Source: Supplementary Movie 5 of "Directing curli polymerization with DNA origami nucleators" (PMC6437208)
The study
The authors work in vitro, without cells, on curli, the extracellular amyloid of Escherichia coli biofilms. CsgA is the major curli subunit and CsgB the minor one. They anchor His-tagged CsgB at chosen positions on triangular DNA origami (edge about 120 nm, height about 1.5 nm), add purified His-tagged CsgA monomers, and image single structures by atomic force microscopy (AFM).

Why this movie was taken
It is the wide-field recording in the in situ high-speed AFM series on CsgA with CsgB-decorated origami. CsgA is 2.0 µM in 1×TAE with 12.5 mM Mg2+, pH 8.0, on mica, in tapping mode in liquid. Single panel, no fluorescent marker; the false colour most likely shows height, brighter being taller. The triangles are the origami; which vertices carry CsgB is not marked. Field 1000 nm × 1000 nm, 6 s per frame, about 13 min in total. The printed frame counter runs from 40 to 168, with no clock. Scale bar 200 nm.

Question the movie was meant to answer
What do CsgA assemblies do over time on this surface, and how, if at all, does their behaviour relate to the position of the origami?

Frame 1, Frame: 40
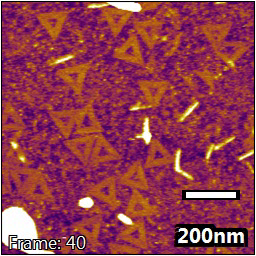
Curli are the amyloid fibres that *E. coli* uses to hold its biofilm together. In the cell, the minor subunit CsgB sits at the outer membrane and templates secreted, largely unfolded CsgA, which folds into stacked β-structure and then recruits further CsgA at the fibril ends. Here DNA origami stands in for the cell surface: CsgB is anchored at chosen positions, and 2 µM purified CsgA is supplied over mica. The test is whether assemblies start, grow or stay where CsgB is, or behave independently of it.

CsgA has already assembled by this first frame, so the earliest nucleation is not captured. Some twenty flat triangles lie on the mica, alone or abutting. Among them are straight, rod-like assemblies roughly 60–100 nm long that stand taller than the DNA, probably short CsgA fibrils. Some meet in bent or branched arrangements, which could be separate fibrils touching or growth from a shared seed. Most rods lie on open mica; a few touch or nearly touch an origami vertex, and a small tall deposit sits at another. Contact alone cannot distinguish CsgB-templated growth from chance landing. The much larger, height-saturated bodies are probably aggregates, and the fine specks may include small CsgA species or scan noise. Growth direction cannot be read from one frame.

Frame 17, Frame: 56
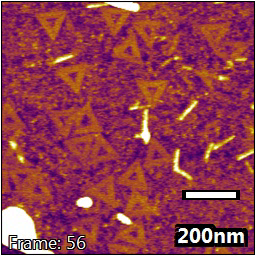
CsgA is elongating from one fibril end while most other fibrils stay paused. The rod attached to the tall deposit gains roughly 30 nm at its free end in about 96 s. Most of that gain comes early, between frames 43 and 45, followed by smaller additions. The new tip now approaches the thin end of the rod beside an origami vertex. Its deposit-bearing end stays put, so this is probably monomer addition at one active tip, though a landed oligomer could also explain the larger step. In other AFM work CsgA fibrils extend from both ends, but with markedly different kinetics [PMC10192328], so one fast and one nearly static end would not be surprising. The neighbouring rods barely change length, so supply alone is unlikely to set their growth.

New short assemblies also appear in the upper right. Two lie at or close to corners of an incomplete-looking triangle from frame 43, and another lies on open mica and later gains a second segment at one end. A further rod appears by frame 53. CsgB capture could explain the corner ones, but the one on mica shows that assemblies also appear, by nucleation or landing, away from origami.

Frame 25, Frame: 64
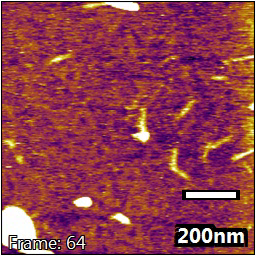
Most new growth has switched to a different fibril. One of the recently appeared short rods, beside the deposit-bearing vertex of a triangle near the field edge, lengthens from about 45–50 nm to about 70 nm between frames 56 and 63. It does this in small steps and extends further by frame 64, when it runs out of the field. Its inner end barely moves while the outer end advances away from the origami, which favours CsgA addition at one active tip. The neighbouring short rod by the incomplete-looking triangle may gain about 10 nm, close to the measurement limit.

The deposit-bound fibril that grew earlier is slowing but has not stopped. Its tip creeps up to about another 10 nm and, by frames 62–63, closes most of the gap to the thin end of the rod lying just under an origami vertex. The bent pair, the branched pair and the free rod on mica hold their lengths. With the same CsgA supply, each tip probably alternates between growth-competent and stalled states. Growth beside one triangle still does not establish CsgB control.

All the origami fade together within the last frame while the fibrils stay in place with ragged outlines, so this is probably degraded tip tracking rather than DNA detaching.

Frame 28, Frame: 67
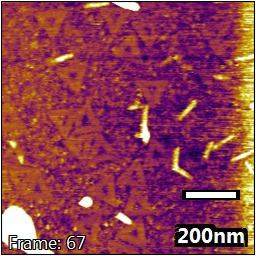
The CsgA fibrils are largely paused over these 18 s. The free rod and the bent pair keep their lengths and angles apart from a small shared drift, so no free tip adds a measurable length even with 2 µM CsgA supplied. So short an interval fits the stalled state proposed earlier but cannot show how long it lasts.

The sharper detail settles one event: the deposit-bound fibril has arrived at the thin end of the rod lying just under an origami vertex. No gap now separates its tip from that rod, so the slow last few nanometres seen before the blur brought the two together. Having grown there over mica, the fibril shows CsgA reaching a vertex rather than starting from it. Whether CsgB, the rod or simple obstruction holds it there cannot be told.

The triangles return in their earlier positions, confirming that the DNA never left and that its disappearance was a tracking fault. The recovered detail also shows the "branched" pair as two straight rods meeting at a narrow, offset junction, which favours separate fibrils in contact over true branching. Near the field edge, the recently growing fibril is separate from the small deposit at the neighbouring vertex, as it was before the blur, and its outer end still reaches the edge. Its extension therefore looks real, although edge noise brightens there.

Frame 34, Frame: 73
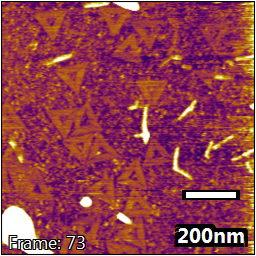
Most CsgA fibrils remain stalled over these 36 s, extending the earlier pause to almost a minute. The bent pair, the two rods in contact and the deposit-bound fibril keep their ends within measurement error, despite the CsgA supplied.

The best candidate for growth is the isolated rod on the far side of the field, near the vertex of a triangle. Its thinner end reaches about 15–20 nm farther along the same axis over bare mica, while its opposite end holds still. That fits one-ended CsgA addition, but the new stretch is faint and sharper imaging may simply reveal it. The short rod near the incomplete-looking triangle may also gain about 10 nm, which is near the limit. A small bump on the free rod could be CsgA bound to its side or a change in tip shape.

The deposit-bound tip stays joined to the rod under the origami vertex. The apparent space between them separates the tip only from that rod's taller part; the rod's thin end, visible since the start, spans it. This tip has therefore added nothing measurable since arriving, though the free tips on mica are mostly silent too, so the vertex need not be what stops it. The triangles stay put.

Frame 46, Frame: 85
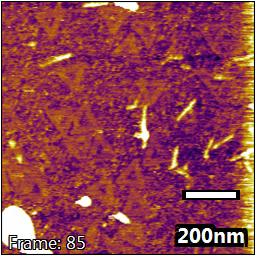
CsgA growth resumes at two sites. The deposit-bound fibril, until now extending only from its other end, puts out a stub about 20 nm past the deposit, clearly present by frame 79 and retained afterward. I earlier described that end as static; either it has become active, or the deposit has seeded or captured a second fibril. The stub runs alongside the adjacent triangle, but CsgB templating remains unproven.

The isolated rod's thinner end also advances roughly 20 nm over mica along its axis, supporting slow one-ended addition there. The free rod holds its length, so neighbouring ends still switch independently.

The bent pair comes apart at its elbow around frames 79–81. The upper rod tilts and its lower end shifts away, while the other arm gains a short side segment. This favours two fibrils held by a weak contact, perhaps parted by the tip; the side segment could be bound CsgA or a displaced fragment. The triangles' renewed fading is again a tracking fault.

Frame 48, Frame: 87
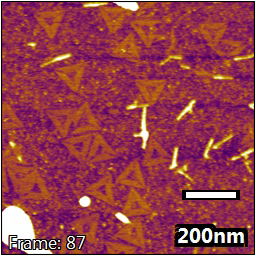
The CsgA fibrils add no clear length over these 12 s; what the recovered image gives is a firm view of how two fibrils meet. The deposit-bound fibril ends against the thin end of the rod beside the origami vertex, making a T-shaped contact just under that vertex. That thin stretch is not new, since the rod already had it, with the same overall length, in the first frame. The junction formed because the deposit-bound fibril grew up to the rod, around frames 62–66. It has kept this contact for about two minutes. That would fit CsgB or the rod holding the tip, an obstructed tip, or an ordinary stall.

With the triangles resolved again in their old places, the bent pair's gap persists, confirming a real separation, and its lower arm keeps its side piece. The stub past the deposit and the free rod's side bump also survive, whereas the round aggregate's tail vanishes as a scanning artefact. CsgA bound to the sides of fibrils or secondary nucleation could explain the bump and the side piece.

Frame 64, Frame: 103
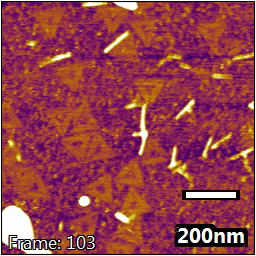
A long CsgA fibril arrives beside origami, while an existing fibril resumes growth. The new fibril is absent in frame 89 and about 100 nm long in frame 90, along one edge of a triangle with its two ends close to that triangle's corners. Growth to that length would need more than 15 nm/s, against about 0.6 nm/s for the growing tip here and 4.5 nm/s for the fast end of another curlin [PMC10192328]. A fibril formed in solution therefore probably landed and stuck. It lengthens to about 120 nm by frames 93–94, mainly at the apex end, then holds to frame 103. CsgB could have captured it, but mica adhesion would look the same.

The deposit-bound fibril's later-activated end advances about 25–30 nm past the neighbouring triangle, mostly after frame 98. The opposite end stays at the T-shaped contact under the vertex, fitting renewed one-ended CsgA addition after a pause.

A rod only about 25 nm long appears by frame 89 on mica between two triangles near the round aggregate and persists. By frame 95 a short segment occupies the separated bent pair's gap and persists, either bound CsgA or a captured fragment. Most other fibrils stay stalled.

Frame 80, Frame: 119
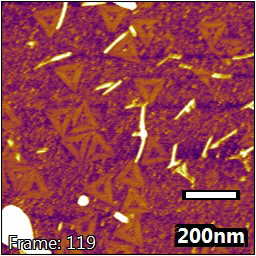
CsgA is now both adding assemblies to the surface and elongating several existing fibrils. A pair of staggered rods, each about 50 nm long, appears on open mica within one scan, at frame 111. By 119 one has gained roughly 30 nm at its far end while its other end stays fixed, and its partner lengthens less. Landed oligomers or short fibrils can therefore elongate away from any origami.

A curved fibril at least 100 nm long arrives beside a triangle between frames 113 and 114, too fast for tip growth, so it probably landed. A short rod also settles at the static 120 nm fibril's end; landing and new nucleation there look alike.

The deposit-bound fibril gains about 30 nm at a nearly steady rate of about 0.6 nm/s, and stops abruptly at frames 112–114, just as its tip meets the next triangle's vertex. Both ends of this fibril now lie at or just below origami vertices, and both grew there across mica, so contact with a vertex need not mean origin at CsgB. The stop on arrival would fit CsgB binding the tip or the DNA blocking it. The isolated rod's thin end and one rod of the touching pair each gain 20–30 nm, so the latter's long stall was reversible. Other tips hold still.

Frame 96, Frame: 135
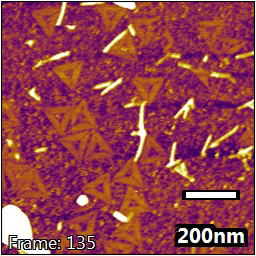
CsgA is still landing or nucleating on bare mica, and the clearest elongation now comes from a fibril's side. The free rod's side bump lengthens into a second arm, mostly after frame 127, reaching roughly 40 nm and lying at a narrow angle to the rod, which keeps its length. Persistence and growth rule out a change in tip shape; the bump was probably a growth-competent CsgA seed, either captured from solution or formed by secondary nucleation.

A bent assembly about 45 nm across appears on open mica at frame 129, then one arm gains perhaps 10–15 nm. A short rod also appears on mica at frames 126–127, and another about 40 nm long by frames 119–120. The rod near the incomplete-looking triangle adds a kinked stretch of about 20 nm at its outer end, away from the DNA. One rod of the touching pair gains about another 12 nm by frame 128, then stops.

In frame 135 the curved fibril is cut off short at the same scan line at which a separate piece appears to its side. The probe has therefore probably pushed aside the fibril's last 20–30 nm during that scan, rather than a new CsgA seed having landed.

The deposit-bound fibril has stalled at the triangle vertex, but the staggered pair and isolated rod also pause on mica, so the DNA need not be blocking it.

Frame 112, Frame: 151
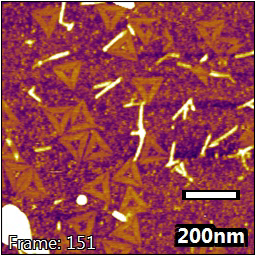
CsgA keeps elongating fibrils far from any origami, and growth still comes in bursts. In the staggered pair, the longer rod resumes growth, gaining about 15 nm by frame 138 and another 10 nm or so by 146, then pausing. Only its far end advances and its partner holds its length, so this is probably CsgA addition at one reactivated tip. A small rod on mica gains about 20 nm between frames 136 and 138 and then stops. The free rod gains about 10 nm at its lower end, and from about frame 142 a separate body, perhaps another captured or side-nucleated seed, thickens beside its other end.

The curved fibril beside a triangle has become a stable hook since frame 136. Its straight part is about 30 nm shorter and has shifted sideways, and a segment roughly 40 nm long now joins it at an angle. This fits the fibril's own end bent or snapped aside by the probe in frame 135, so the hook is not evidence of growth, although some CsgA may have been added to it.

The deposit-bound fibril and isolated rod remain stalled. A new short rod near the round aggregate is only just visible at frame 151. None of these changes shows a role for CsgB.

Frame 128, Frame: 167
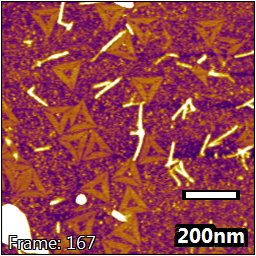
CsgA fibrils that had been static or newly formed are now in a growth burst. The 120 nm fibril that arrived along a triangle's edge at frame 90 restarts. It sends a thinner extension of about 60 nm along its axis over open mica: roughly the first 30 nm appears within one scan, at frame 158, and most of the rest between frames 161 and 164. A landed fibril can therefore stall for minutes and then resume CsgA addition at one tip, though the sudden first piece could be a landed oligomer. The growing tip starts just outside one corner of the triangle and heads away, so CsgB at that corner is neither shown nor ruled out.

Other tips move toward DNA. The bent assembly on mica lengthens one arm by about 30 nm until it reaches a triangle's corner, and the short upright rod near the round aggregate gains about 10 nm toward the vertex of the triangle beside it. The newer rod near that aggregate gains roughly 20 nm without meeting a vertex.

Beside the separated pair, a rod about 70 nm long is absent at frame 160, present at 161 and persists. That is too sudden for the usual tip growth here, so it probably landed, or a side piece swung out.

The deposit-bound fibril and the staggered pair remain stalled. Tips start and stop independently, and their growth has no single relation to origami: some head away, some end at vertices, some never meet one.

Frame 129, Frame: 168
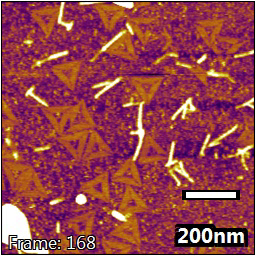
The CsgA fibrils add no measurable length over these last 6 s, as expected when tips grow in bursts and are checked over so short a gap. The 120 nm fibril's new thin extension, the deposit-bound fibril, the staggered pair and the rod that appeared beside the separated pair all keep their lengths and positions. The last of these is therefore stably adsorbed, at least over several scans.

One small difference is at the bent assembly's elbow, where the short arm now seems to cross the long arm in a T. CsgA may have bound there or the arm may have pivoted, but the shift is about 10 nm in one frame and cannot be confirmed.

The closing state shows what can be said about position. Fibrils grow on bare mica, yet both ends of the deposit-bound fibril and one arm of the bent assembly have come to rest at or within about 20 nm of origami vertices after growing there. That could reflect CsgB binding arriving tips, DNA obstructing them, or chance. Because the CsgB-bearing vertices are unmarked and nucleation began before recording, this movie cannot separate these, nor exclude CsgB seeding some of the fibrils beside origami.

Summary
CsgA polymerises without cells here: assemblies form or land from solution, adhere to mica and lengthen at their tips, probably by monomer addition, while the flat DNA triangles stay in place. Minutes are counted from frame 40. Short fibrils were already present then, so the first nucleation was missed. The deposit-bound fibril grew at one end, mostly within 0.5 min, and by about 2.5 min (frames 62–66) met a rod lying just under an origami vertex. It later grew past the deposit on the opposite side (about 3.7–7.3 min, frames 77–113), at a steady 0.6 nm/s after frame 98, and stopped on reaching a second triangle's vertex, about 230 nm long from about 100 nm. Neighbouring tips paused and restarted at different times in the same CsgA solution, so each tip's own state probably governs much of its growth. The bent pair separated at about 4 min. New assemblies appeared from frame 43 and more often after 5 min (frame 90); some appeared too long too suddenly for tip growth and probably landed. Several then elongated, including the 120 nm fibril, which stalled for minutes before adding about 60 nm between 11.7 and 12.4 min (frames 157–164). The curved fibril's hook (from frame 136) is probably its end pushed aside by the probe, not growth.

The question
The movie answers this partly. It clearly shows CsgA assemblies appearing, elongating intermittently and persisting on the surface (compare frames 40, 87, 135 and 168). It also shows that origami contact is not required: the staggered pair and the bent assembly arose and elongated on open mica (frames 111–146 and 129–167). The clearest relation to origami is arrival: both ends of the deposit-bound fibril and one arm of the bent assembly grew over mica and came to rest at or within about 20 nm of a vertex, and a short upright rod was growing toward one at the end. Two companion close-ups of this same field, following the deposit-bound fibril and the upright rod, are presented as examples of arrival. Points that close to a vertex make up roughly a tenth of the field, so arrivals may exceed chance, but the cases are few and picked afterward. Departure from a vertex was not clearly seen; the 120 nm fibril landed along a triangle's edge, and its later extension started just outside a corner. With CsgB positions unmarked, no undecorated control and early nucleation missed, CsgB seeding or capture is neither shown nor excluded.

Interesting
Some extensions look thinner or lower than their parent fibrils: the isolated rod (frames 87–168) and the 120 nm fibril (frames 158–168). A single protofilament might outgrow a bundle; curli fibrils do associate laterally into bundles [PMC10192328]. I am moderately sure of the difference, not its cause; calibrated height profiles and higher-resolution AFM could test it.

The free rod's side bump became a second arm (frames 73–135), and another piece grew beside its other end from about frame 142. This could be secondary nucleation or capture of a growing seed. Side growth is fairly certain, its origin not. Adding preformed fibrils at varied monomer concentrations, with faster imaging and a secondary-nucleation inhibitor, could separate these.

The deposit-bound fibril stopped within a scan or two of reaching a triangle vertex after steady growth, and stayed stopped (frames 113–168, about 5.5 min). CsgB might bind its tip or DNA block it. The coincidence is clear, but fibrils on mica also stall, so confidence in either cause is low. Comparing stall durations after many encounters with marked CsgB vertices, bare vertices and mica would test this.

